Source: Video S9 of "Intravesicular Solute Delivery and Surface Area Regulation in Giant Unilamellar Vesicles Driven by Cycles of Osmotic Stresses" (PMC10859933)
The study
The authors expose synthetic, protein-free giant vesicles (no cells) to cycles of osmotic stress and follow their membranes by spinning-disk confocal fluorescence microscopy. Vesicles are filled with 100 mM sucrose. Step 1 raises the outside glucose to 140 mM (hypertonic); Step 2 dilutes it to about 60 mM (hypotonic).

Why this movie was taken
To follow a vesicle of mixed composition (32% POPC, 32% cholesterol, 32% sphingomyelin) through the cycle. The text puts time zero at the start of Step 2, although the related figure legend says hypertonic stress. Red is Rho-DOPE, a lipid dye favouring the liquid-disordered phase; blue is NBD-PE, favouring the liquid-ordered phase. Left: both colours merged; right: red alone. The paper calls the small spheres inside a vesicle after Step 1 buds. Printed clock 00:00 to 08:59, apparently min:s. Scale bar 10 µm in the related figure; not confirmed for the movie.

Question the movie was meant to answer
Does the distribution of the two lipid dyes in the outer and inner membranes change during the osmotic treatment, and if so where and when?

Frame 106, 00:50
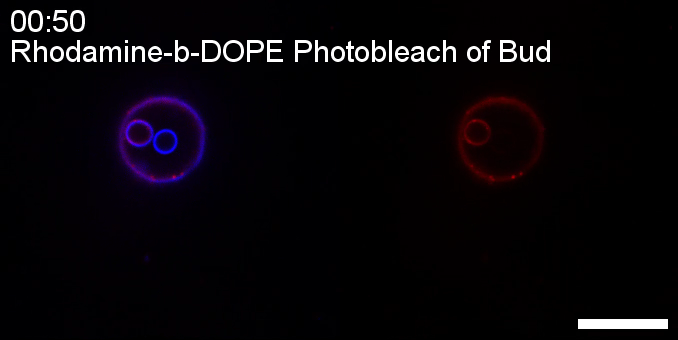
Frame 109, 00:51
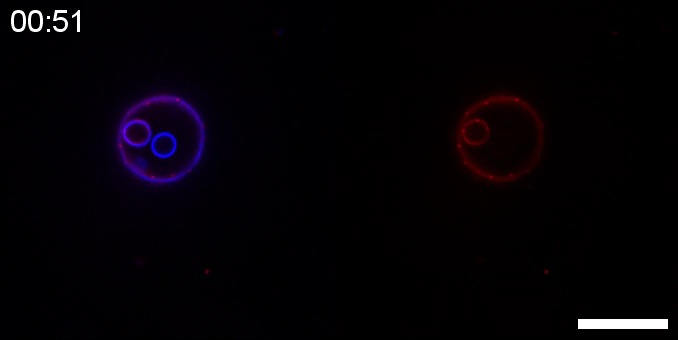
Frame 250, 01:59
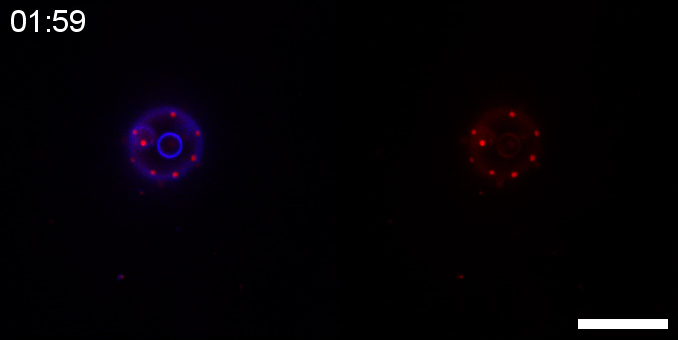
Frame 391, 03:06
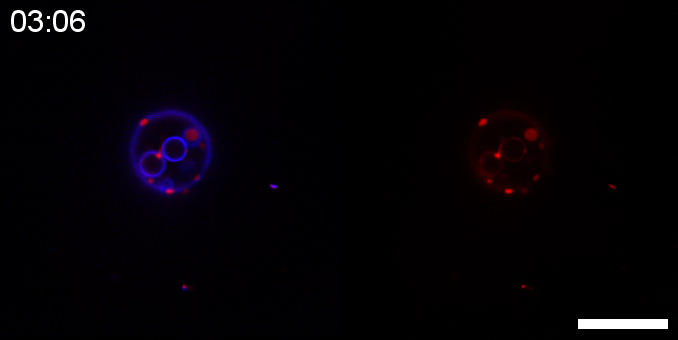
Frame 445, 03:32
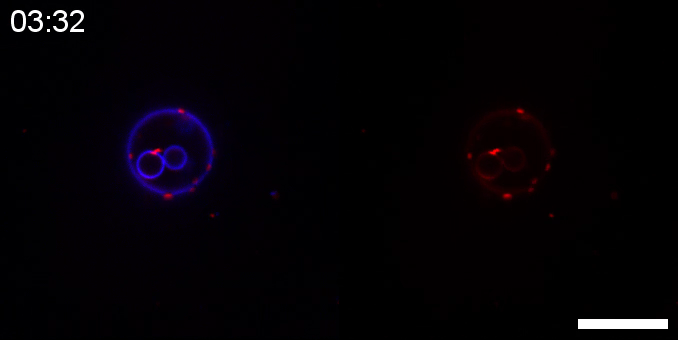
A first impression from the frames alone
Membranes of one vesicle sort at different times, and the order does not obviously follow light dose. Seen: at 01:31 and more clearly 01:47 the small upper right bud already carries a Rho-DOPE patch and the outer rim has spots, while the largest bud keeps an almost uniform Rho-DOPE ring. That ring dims and one spot dominates it only by about 02:49-03:05. The bleached bud, which took the strongest light, keeps a continuous NBD-PE ring and shows a clear domain only at 04:06. This puts bud sorting earlier than my summary's 02:33. Known: if all membranes shared one composition and tension, they should cross the phase boundary together. Inference: the buds may be compositionally or mechanically separate compartments. If local photo-oxidation were the only cause, the bleached bud should sort first. Caveat: its dark dye could hide an early domain.

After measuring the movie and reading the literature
Only the bleached inner sphere looks late
In one synthetic vesicle the outer membrane and the largest inner sphere both became spotted within about ten seconds of a bleaching flash, so that sphere is not late as claimed, while the bleached sphere showed few spots for another minute or more, for reasons one optical slice cannot settle.

The claim rests on one vesicle, and the tests that could settle its cause (z-stack, repeat bleach, unflashed control, a fresh dye) cannot be run here. The movie is also not the osmotic-cycle movie: it matches Video S7 and Fig. S6, a mixed-lipid vesicle after hypertonic Step 1 whose inner bud is bleached.

The reader's order was small bud and rim, then the largest bud near 03:00, then the bleached bud at 04:06. Spot counts contradict the middle step. The largest bud has a spot in 0 of 26 frames before the flash, 1 of 4 at 39.5-45 s, and every frame from 45.5 s to 160 s. The rim is positive in 3 of 26 and then 4 of 4. The bud therefore follows the rim by at most about 5 s. What changes near 03:00 is coarsening of several spots into one or two. Frame 226, on which the claim leans, is a plane with little spot signal; frames 211, 220 and 241 show bright spots. The small bud enters the plane too late to be timed.

The last step partly survives. The bleached bud was unreadable at first: artificial spots as bright as its own ring are missed until about 66 s. From 75 to 160 s they are found in 59 of 59 frames, yet real spots appear in only 17 of 59, against 59 of 59 on the largest bud. That deficit is seen. It weakens with a more lenient threshold (43 of 59, with pre-flash false positives), so the spots may be faint rather than absent, and they may lie outside the optical section. Its first spots are near 01:31, not 04:06.

A sealed, separate bud is not supported. Its dye relative to the rim recovers from 0.17 to about 1.3, against 1.34 before, with a 56 s time constant, in line with the paper's use of the movie. Absolute signal stays low because the other membranes dimmed too. Exchange this slow still leaves room for temporary differences.

Onset lies between frames 76 and 97, across the flash, and untargeted membranes lose about half their red signal. Light-driven lipid oxidation is the likely trigger; it is inferred, not tested. Oxidation-driven separation is known.

The paper shows the patches in Fig. S6 without comment and reports a different staggered order in S9. What is left as new is a lagging bleached bud in one vesicle.

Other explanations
1. Buds are separate compartments that sort independently (first reader). For: bleached-bud deficit, 17 of 59 against 59 of 59 frames. Against: dye recovery indicates a lipid-permeable connection and the largest bud follows the rim within about 5 s. Slow exchange (56 s) still allows temporary differences. 10%.

2. The bleached bud has domains but they sit out of plane: it is nearly always cut at its equator, while the large bud is often seen at its cap too. For: no z-stack. Against: 59 equator frames. 40% as the cause of the deficit.

3. The bleached bud really holds fewer or smaller disordered domains, because of its dose, its neck or its composition. 35% as the cause of the deficit.

4. Its early domains are dimmer because incoming dye had not equilibrated. For: more positives with a lower threshold (43 of 59), and a bleached/large-bud ratio of 0.45-0.80 in that window. 25%.

5. Osmotic Step 2 tension triggers sorting. Against: this vesicle had Step 1 only. 5%.

6. Debris. Against: zero on both buds before, near zero in lumen control discs, growth into patches. 2%.

The first reader's logic that oxidation would make the most-exposed bud sort first is untested, because that bud was unreadable for its first 25 s or so.

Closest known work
Nearest: PMC10859933 (source, opened). Same system and same idea of membranes sorting at different times; differs in having no flash and a buds-first order. Left as new: only the lag of a bleached bud in one vesicle.

PMC9845225 (passages opened): photo-oxidation of vesicles; states that peroxide-induced phase separation in saturated/unsaturated/cholesterol vesicles was already reported. Same proposed trigger; no buds.

PMC10797634 (passages opened): peroxidation drives phase separation in cell-derived vesicles; its references include Ayuyan & Cohen 2006 and Zhao et al. on light-induced coexistence. Differs in membrane and chemistry.

PMC4197780 (only reference-list passage returned; abstract in search): osmotic tension drives domains; cites Ayuyan & Cohen.

PMC1557570 (Ayuyan & Cohen): tried, not available.

PMC10784401: search abstract only, theory of neck-joined spheres with domains.

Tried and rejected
First ring tracker lost the large bud after about frame 250; replaced by hand anchors with local refinement. First spot counter gave 1.4-1.6 false spots per frame on smooth pre-flash rings; replaced by a curvature detector. My first reading, that the whole order is a viewing artefact, was dropped after the artificial-spot test showed that the bleached bud could report spots from 75 s and still showed few. A fixed absolute threshold is unusable because ring texture triggers it in 19 and 21 of 26 pre-flash frames. Frames 79 and 82 were left out of counts (different focal plane). Control discs after about 119 s are few or missing. NBD intensity in the bleached bud is not used as a phase marker (near saturation). Searches on NBD/Rho dequenching found nothing direct.

